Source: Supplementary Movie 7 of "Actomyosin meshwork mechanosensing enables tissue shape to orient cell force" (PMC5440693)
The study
The authors change the shape of the contracting tissue, or its mechanical surroundings, in early Drosophila embryos during ventral furrow formation, when ventral cells constrict their apical surfaces and the tissue folds inwards. They ask whether this affects how the cells organise actomyosin and direct force.

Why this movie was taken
It shows a live Spn27A-RNAi embryo, in which depleting an inhibitor of ventral fate widens the contractile domain around the embryo circumference. Two horizontal lines, each 60 µm long, were cut repeatedly with a 2-photon laser (about every 30–60 s in the methods), intended to lower mechanical resistance along the dorsal–ventral (vertical) axis but not the anterior–posterior (horizontal) axis. Yellow lines mark the cuts; yellow arrows are added by the authors. Green is sqh::GFP (myosin II regulatory light chain), a maximum-intensity projection of the apical signal. Single panel, surface view; the printed clock runs from 0 to 12 min. No scale bar is visible in the frames seen.

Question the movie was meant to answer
How is apical myosin arranged over time in the cells between the cuts, and how does it compare with regions away from them?

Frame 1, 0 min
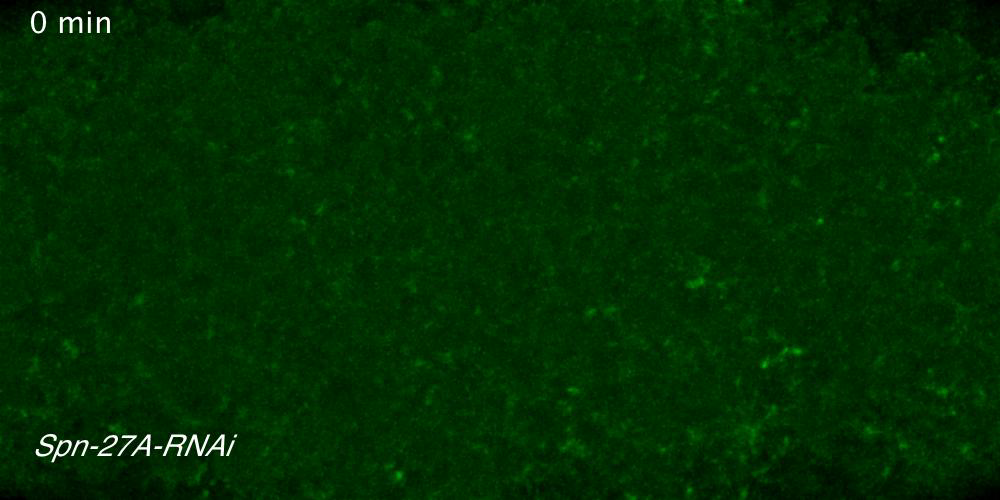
The tissue is the ventral epithelium of an early embryo, a single sheet of cells whose outward-facing apical surfaces are about to contract. In these cells, Toll signalling normally drives Twist and Snail, which act through Fog, T48 and RhoGEF2 to activate Rho1 and its kinase. Myosin II then assembles on actin in pulses across the apical cortex, and adherens junctions join neighbouring cells' networks into one that carries tension. In wild-type embryos the contractile domain is long and narrow, so cells shorten more easily along the dorsal–ventral axis. Tension stays higher along the anterior–posterior axis, and myosin comes to align with it. Spn27A normally restrains the protease cascade that activates Toll, so depleting it widens the domain and should make resistance more equal in the two directions. The cuts test whether easing dorsal–ventral resistance alone is enough to reorient myosin.

At 0 min the tissue is at or just before the onset of apical myosin accumulation. Sqh::GFP is mostly diffuse, with scattered small clusters and a few short streaks, somewhat more numerous toward one end of the field and one lateral edge. The central cells have only faint patches, with no connected network or obvious shared orientation. No cut is marked yet, so this serves as the baseline.

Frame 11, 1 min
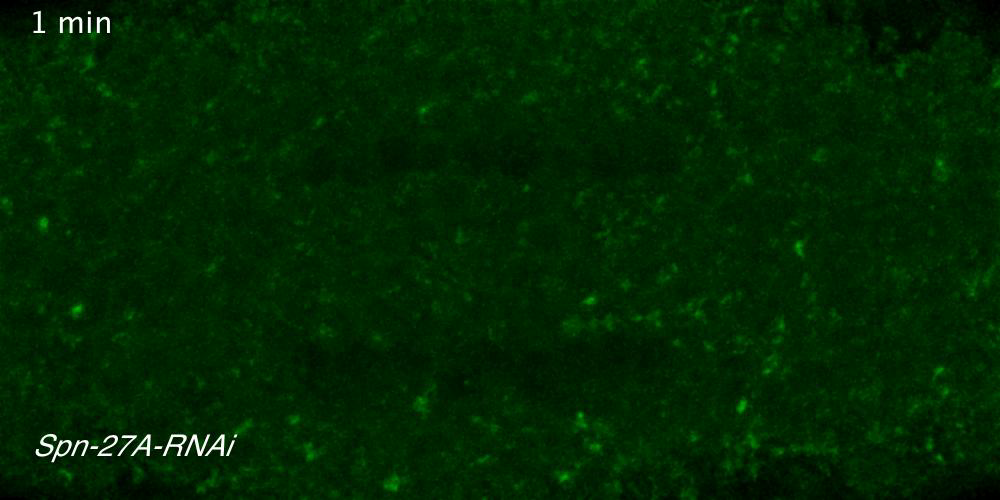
The laser has now severed the apical cortex along two anterior–posterior lines, while myosin activation in the surrounding tissue is only starting. Two parallel bands lose Sqh::GFP at the first cut, refill very slightly, then darken again at the second cut about 50 s later. Bleaching probably adds to this loss, so dimness alone does not measure how much cortex was destroyed. The bands have not visibly gaped, as expected if little tension has built up yet.

About 6 µm inside one cut line, roughly a cell diameter away, myosin gathers into a broken row that persists through the interval. A cluster was already there before the first cut and the row grows around it, so the wound did not start this site of assembly. A local wound response, perhaps calcium- and Rho-driven, could still have extended it, and its alignment with the cut should not yet be read as tissue-wide reorientation. The other margin shows no comparable row.

Elsewhere, individual clusters appear and fade, suggesting early pulses, and they become more numerous outside the cuts. Cells between the cuts still lack a connected, oriented network.

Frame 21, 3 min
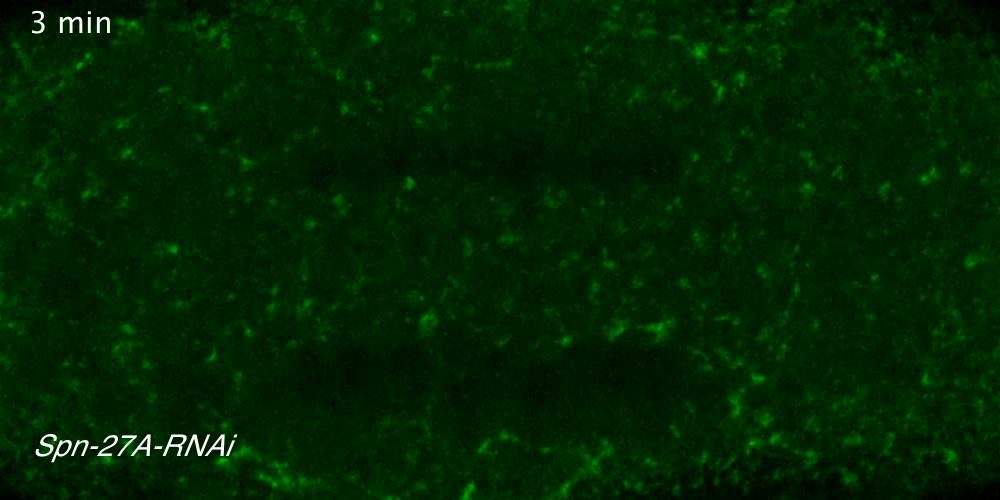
Myosin activation is spreading through the ventral epithelium, and the first local coalescence is under way. Sqh::GFP clusters have become more numerous and coarser, including in the cells between the cuts, where only faint patches were seen before. These clusters remain separate with no obvious shared direction, so any effect of lowering dorsal–ventral resistance is not yet visible. Rho1 signalling is probably rising in these cells, but their patches have not joined across junctions into a network that carries tension.

Cells outside the cuts are further along: beyond one end of a cut and lateral to it, spots have merged into short, branched strands. The row along that cut's inner margin first sharpened and lengthened, then broke into a few thicker patches. That weakens the idea of a wound cable, which should become more continuous, though a transient wound response is still possible. The same cut's dark band has broadened slightly, which could be recoil under growing tension or simply loss and bleaching from repeated cutting.

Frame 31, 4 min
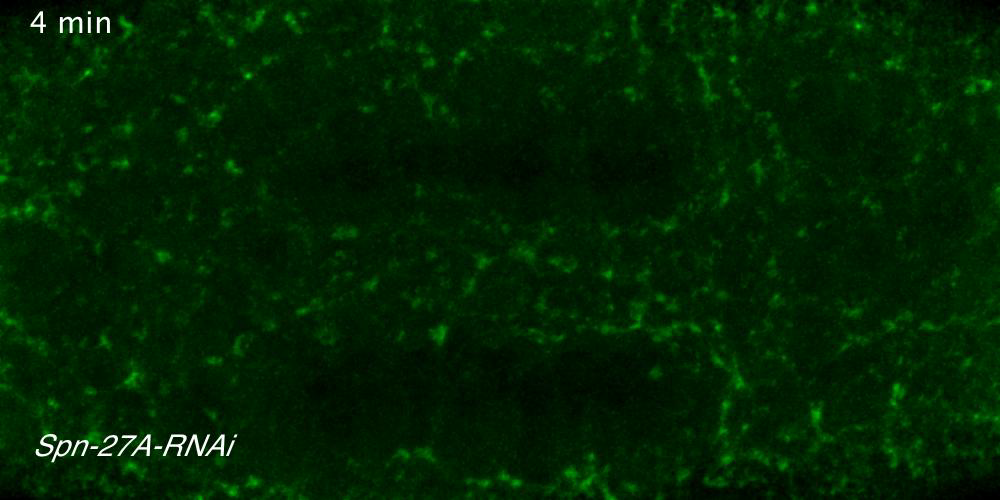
The cells between the cuts are starting to join their myosin patches into a network, where a minute ago they held only separate clusters. Sqh::GFP spots there have merged into short strands, several running roughly along the anterior–posterior axis or oblique to it. This is an early hint of the bias expected if dorsal–ventral resistance has fallen, but the strands are short and many clusters remain isolated. The longest strand follows the inner margin of one cut, where patches rejoined into a thin line late in the interval. A wound response could contribute there, so it is weak evidence for reorientation.

The cut bands now open. The cortex beyond each cut moves some 3–5 µm away from the strip over about a minute and a half, which bleaching cannot produce. Contraction on both sides is probably pulling the weakened cortex apart, and two further cuts in this interval keep it weak.

Just beyond one end of the cuts, myosin has instead built persistent strands running largely dorsal–ventral. Cells there are still coupled to intact tissue in that direction, and tension probably concentrates around the cut tips. Farther away, strands are branched with mixed orientations.

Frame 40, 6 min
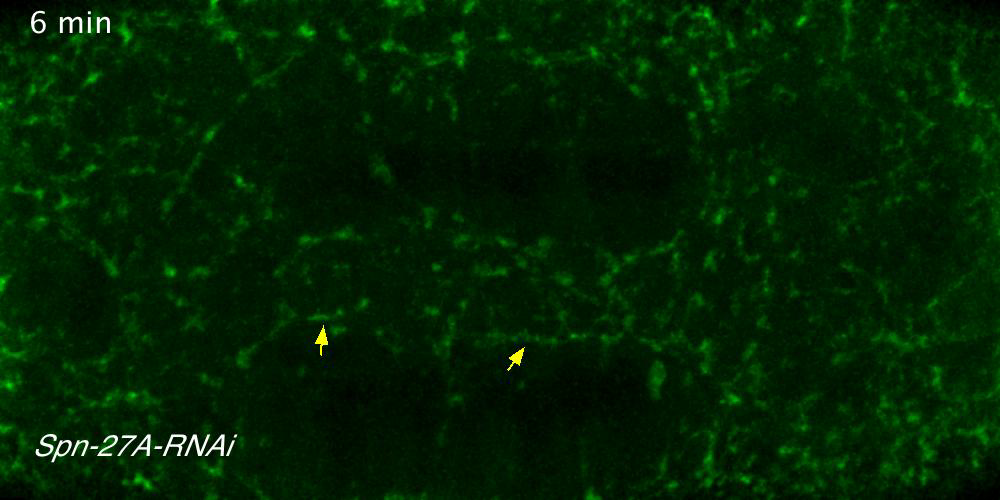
The cells between the cuts are now organising myosin mainly along the anterior–posterior axis, as expected if their apical networks meet less resistance dorsoventrally. Sqh::GFP patches merge into longer strands, including the two the authors mark. Shorter, similarly oriented strands lie along the other cut's inner margin, which earlier had no comparable row. The middle of the strip shows no net direction yet. Because the aligned strands lie near cut edges, a wound response remains a partial alternative.

The strip narrows slightly, while the cortex on both outer sides moves away from it by about 2 µm relative to the uncut tissue alongside. Opening on both sides with no new cut marked suggests continued contraction around a weakened cortex. Release is incomplete, because a dorsal–ventral myosin strand runs out of the strip's middle and part-way across one band.

Away from the cuts, the network is denser and still branched, with mixed orientations. Beyond the cut ends, dorsal–ventral strands persist at one end and a long oblique strand has formed near the other, perhaps following tension redirected around the gaps.

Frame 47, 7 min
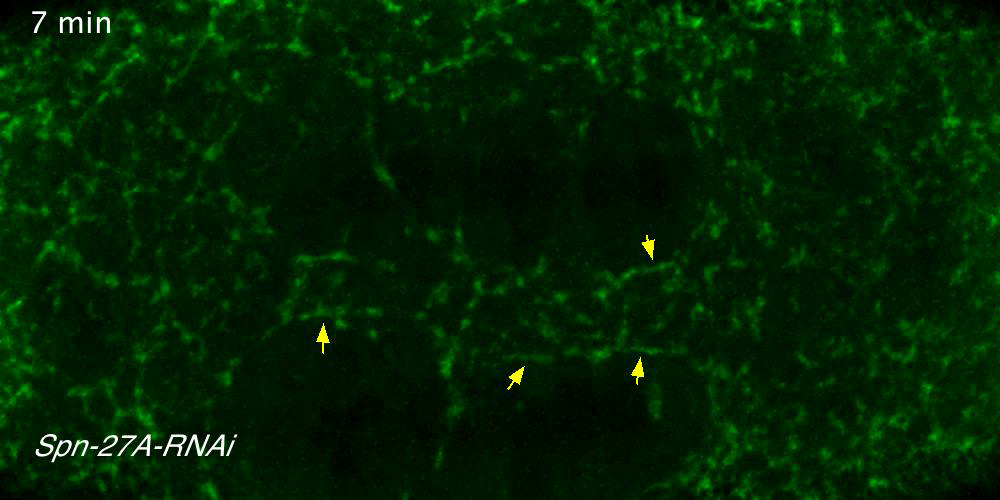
The cells between the cuts keep their anterior–posterior myosin bias, while the strip continues to narrow dorsoventrally, most clearly toward one end. Strands now follow both margins, but they keep remodelling: one newly marked strand, already present at 6 min, became patchy before reconnecting, and the long opposite strand gained a straight segment while a gap opened within it. This turnover suggests pulsed assembly and shifting tension rather than a stable wound cable. Cross-links between the margins show no common direction, so alignment is still confined to the cut edges.

Dorsoventral release remains incomplete. The myosin strand that ran part-way across one depleted band at 6 min now reaches farther and is about twice as distinct, and thinner ones lie in the other band. These may be surviving or reassembled cortex, or the borders of cells stretched across the band.

Away from the cuts, cells have accumulated more Sqh::GFP and joined it into a denser branched mesh without one dominant direction. More myosin alone therefore does not produce the strip's bias; local mechanics or injury must contribute.

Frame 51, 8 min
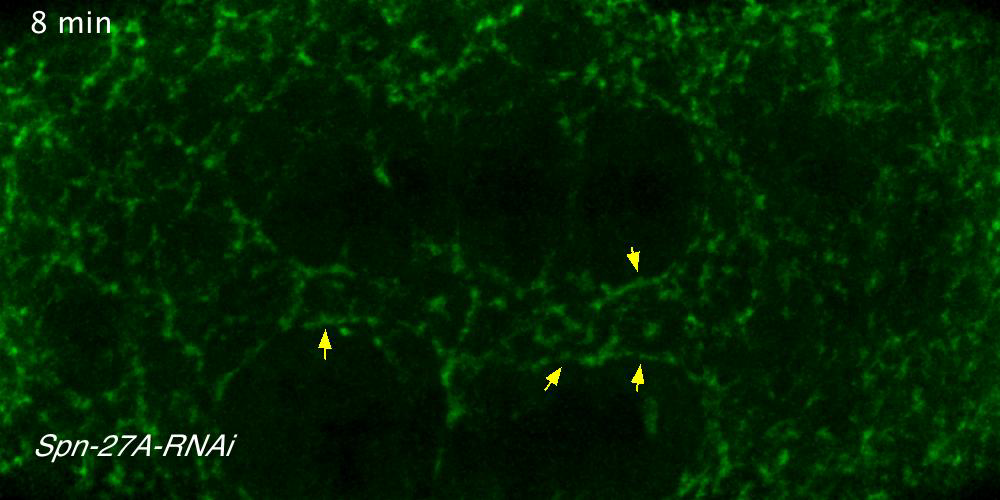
The cells between the cuts are consolidating their anterior–posterior strands while the strip keeps shortening dorsoventrally. The uncut tissue beside the strip is sliding toward one of the cuts. One margin travels with it, while the other lags behind, so the strip narrows mainly because its second margin draws inward relative to its surroundings. Along the margin that moves with the tissue, the marked strand becomes thicker and more continuous. Along the opposite margin, one marked segment fades as its neighbour persists, so the overall bias outlasts individual strands. Merging of neighbouring patches under tension probably contributes, though Sqh::GFP cannot separate this from new assembly.

Inside the strip, myosin forms short curved links and small ring-like arrangements rather than parallel cables, so alignment remains strongest at the margins and injury remains a partial explanation.

At the cut ends, strands now curve around the depleted regions, most clearly at one end, suggesting that tension is being routed through intact tissue. The myosin strand bridging one band persists, and the main line crossing the other becomes more distinct, supporting incomplete dorsoventral release. Farther away, cells keep a dense, branched mesh without one dominant orientation.

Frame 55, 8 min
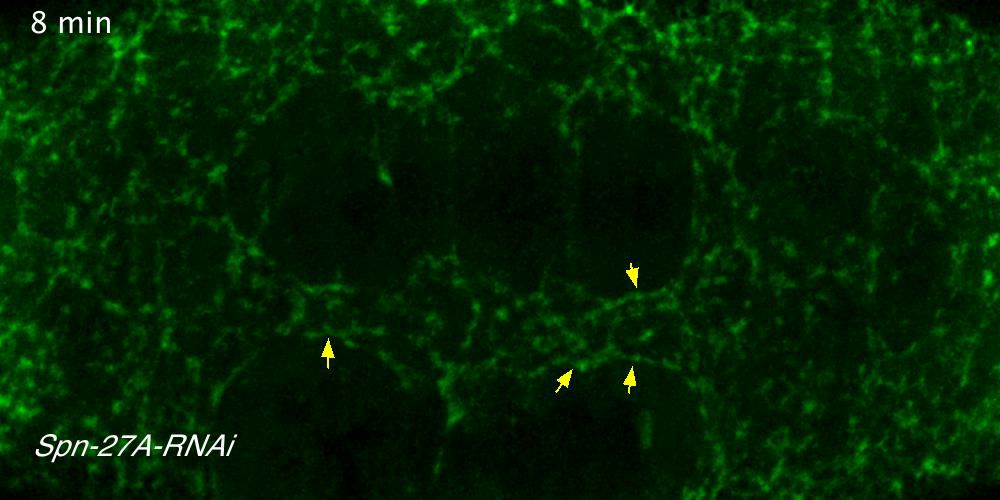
The cells between the cuts are compacting their myosin network as the strip shortens further, losing about an eighth of its dorsoventral width in 40 s. The whole strip also shifts toward one cut, but uncut tissue beside it shifts by the same amount, so this displacement is shared and does not show unequal release. Relative to that tissue, the margin facing the direction of movement draws inward and the other hardly changes.

The marked strands near one end stay continuous and anterior–posterior or slightly oblique. The small rings between them crowd into a tighter mesh, probably as the apical surfaces shrink. This could bring existing Sqh::GFP closer together without new recruitment. The marked strand at the other end becomes patchier, so turnover continues.

Myosin bridges across both depleted bands persist, though some have dimmed, so dorsoventral release remains incomplete. Beyond one end of the cuts, a thin dorsal–ventral strand lengthens while nearby patches remodel, consistent with tension carried through intact tissue. Distant cells keep their dense, mixed-orientation network.

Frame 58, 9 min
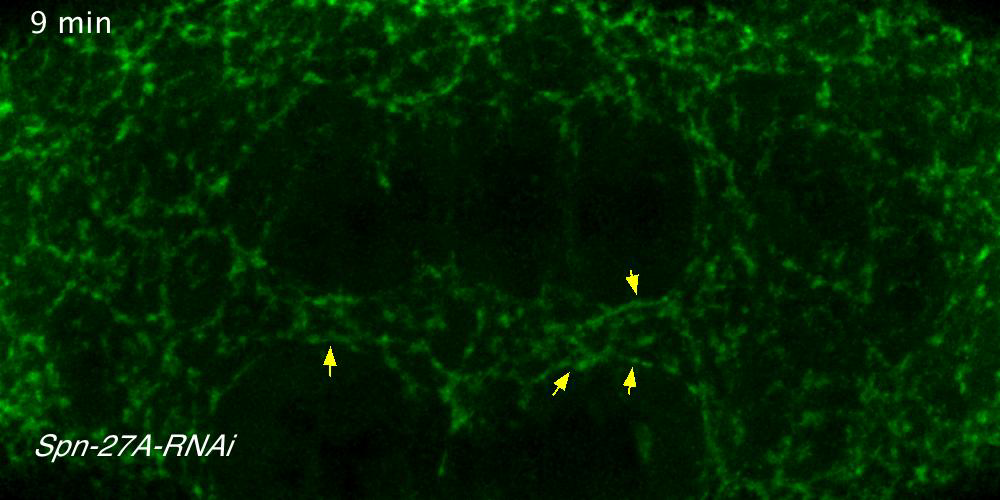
The cells between the cuts are linking myosin into a longer supracellular strand while the strip narrows by more than a tenth. Along one margin, marked Sqh::GFP patches join into an almost unbroken, straight strand, anterior–posterior to oblique, which suggests it is being pulled taut. The strand facing it breaks up near the cut end, while its neighbouring oblique segment persists, so gain and loss still run side by side. Toward the strip's other end, both margins shift the same way, with the leading one moving less, so that end narrows too while it is carried along with the uncut tissue beside it.

Beyond that end, patches join into curved strands around dim areas roughly the size of one or a few cells. A thin dorsal–ventral strand sharpens there and then fragments as an anterior–posterior link forms, so no direction is stabilised. Past the opposite end, dorsal–ventral strands become more continuous beside both gaps, consistent with tension routed around them. Remnants of the bridges remain, so release is still incomplete.

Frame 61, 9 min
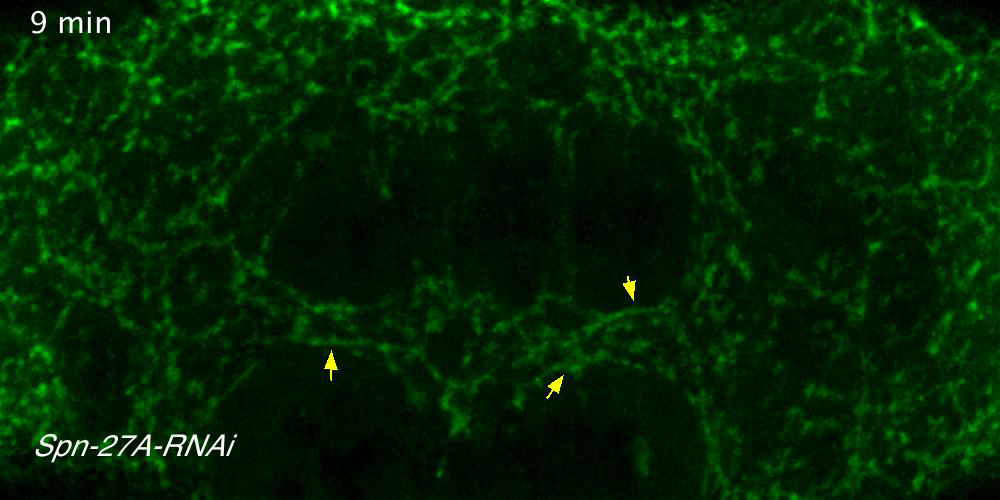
The cells between the cuts strengthen their anterior–posterior myosin bias. Toward one end of the strip, which was already aligned, marked Sqh::GFP patches join along one margin into a thin, straight strand. The two margins there draw closer, so this end narrows further. Straightening during narrowing fits a network held taut along the anterior–posterior axis while it yields dorsoventrally.

At the opposite end, one marked strand persists, but the facing one briefly forms a continuous arc and then breaks up, so the bias still outlasts individual strands. Mid-strip, myosin surrounds a dim area about the size of a cell, and strands there show no anterior–posterior preference, so alignment is still far from uniform.

One bridge across a depleted band thins while another sharpens into two fine dorsal–ventral lines, so some coupling probably survives. Around one end of that band, patches connect into an oblique strand following its curved edge, consistent with tension being routed around the gap, though a wound response could contribute. Beyond it, curved links straighten while others form, leaving mixed orientations.

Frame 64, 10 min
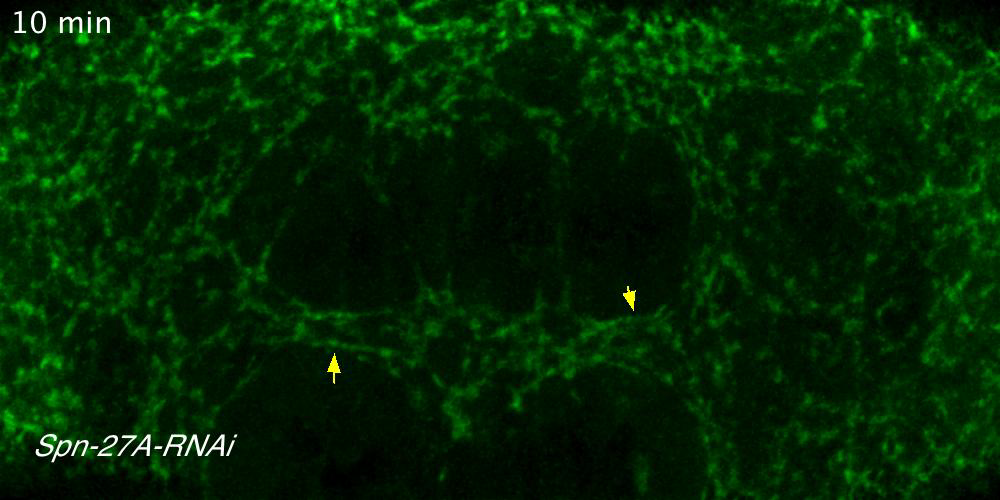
The cells between the cuts largely hold their anterior–posterior myosin bias as individual strands keep turning over. At one end of the strip, the marked strand and the one facing it stay nearly parallel as they approach each other, and this end loses about a seventh of its width in half a minute. At the other, the marked strand becomes patchier while Sqh::GFP along the facing margin joins into a clearer arc. The margins there draw slightly closer, and mid-strip the network remains cross-linked.

The main bridge across one depleted band keeps thinning, leaving a myosin tuft at the strip's margin. Coupling there is probably weakening, through rupture or disassembly, although bleaching could also dim it. The strongest dorsal–ventral line across the other band keeps its contrast, so release is not complete.

Beyond one end of the cuts, cells resolve patches into several fine oblique strands leading toward the gap's corner, consistent with tension routed around it. Farther away, myosin stays branched without a shared direction, so the strip's alignment is still local.

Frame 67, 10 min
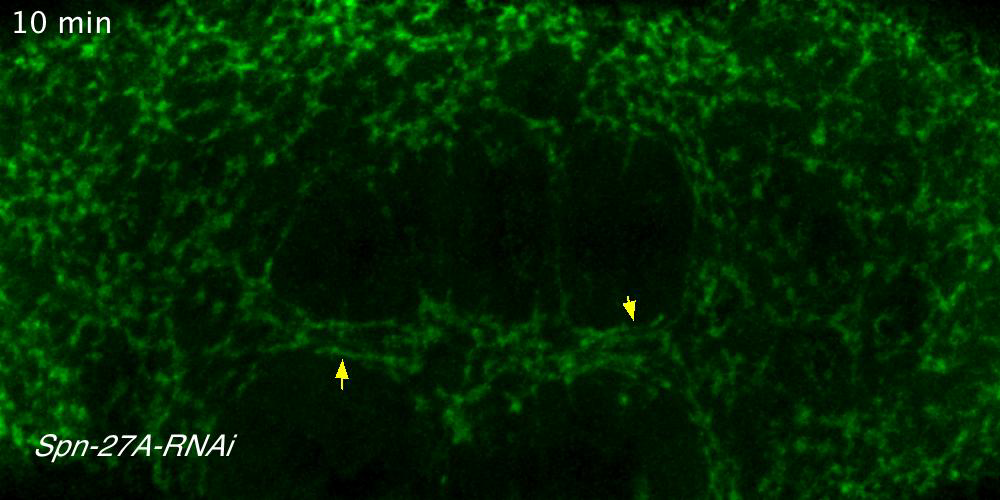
The strip between the cuts keeps its anterior–posterior myosin bias and narrows only slightly more, while the whole tissue slides toward one cut. The strip, the uncut cells beside it and the cortex across the gap behind it (the trailing gap) all move by about the same distance, so the gap does not widen and the movement gives no sign of unequal release. Tissue-wide flow or rolling of the embryo would explain it.

The two ends exchange states again. The marked strand that had become patchy rejoins into a cleaner, nearly straight line, while the arc facing it breaks into patches. At the other end, paired strands remain nearly parallel. Mid-strip links persist.

Several thin dorsal–ventral lines span the trailing gap, spaced about a cell width apart, and spurs rise toward them from the strip's margin. They may be the borders of cells stretched across the gap, so some coupling probably survives. At one end of the cuts, curved strands still border both gaps, consistent with tension routed around them.

Past the opposite end, the fine oblique strands leading toward the gap break back into separate clusters, so that local alignment was transient. Distant cells remain without a shared orientation.

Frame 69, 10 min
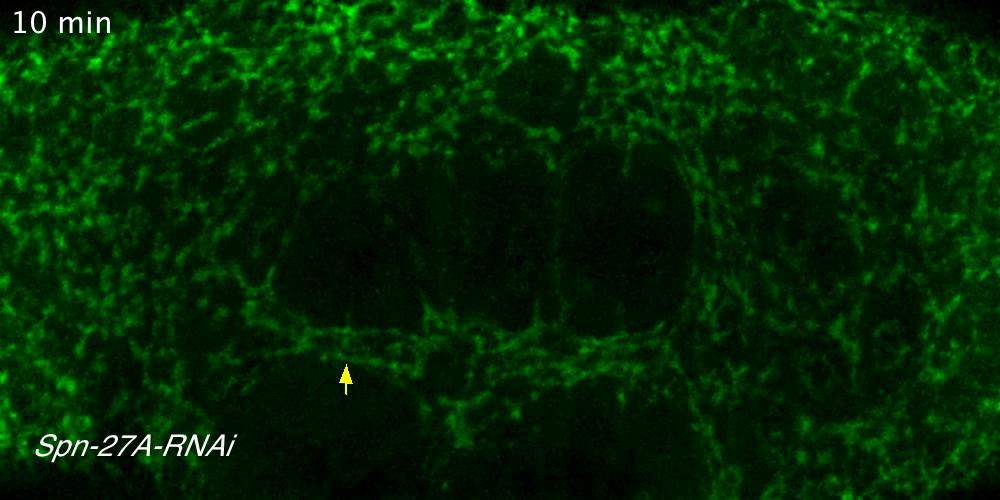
The cells between the cuts keep their anterior–posterior myosin bias while one of its clearest strands loses definition. At the end that has lost its marker, the margin strand breaks into shorter pieces and the strip thins very slightly, so its strands crowd into a cross-linked bundle. At the other end, the paired strands stay nearly parallel. Both ends are carried toward the same cut together with the uncut tissue around them, so this shift is not the strip's own. The bias therefore still outlasts individual strands.

Short dorsal–ventral spurs raise the strip's trailing margin into small peaks, and several thin lines still span that gap, the strongest as distinct as before, so some pulling across it probably remains. Fine curved strands persist around one end of the same gap, consistent with tension routed through intact tissue.

Past the opposite end, cells link some clusters into a short anterior–posterior strand, while others form an arc around a dim, roughly cell-sized area. Anterior–posterior links can thus form away from the cuts, but there they remain isolated within a mixed network.

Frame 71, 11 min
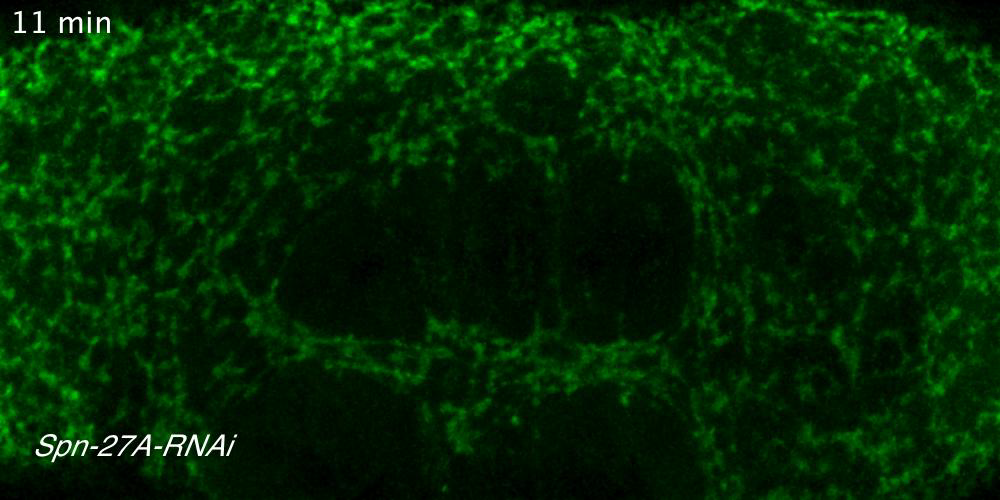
The strip between the cuts holds its anterior–posterior myosin bias while the tissue as a whole keeps sliding toward the same cut. The cortex across the trailing gap and the uncut cells beside the strip move at least as far as the strip does, so the gap stays about the same width and the slide is shared. At the end whose last marker has now gone, Sqh::GFP still forms two long strands, one nearly straight along the trailing margin and the other oblique beneath it. The other end remains a cross-linked bundle. Thin dorsal–ventral lines, about a cell width apart, still cross the trailing gap, so some coupling probably survives.

Beyond the two-stranded end, cells join separate patches into a longer oblique strand beside the gap's corner. Fine oblique strands appeared and broke up near this corner earlier, so the tissue may repeatedly rebuild a tension path around the gap. Farther out, clusters rearrange without a strong shared orientation, so the strip's alignment remains local.

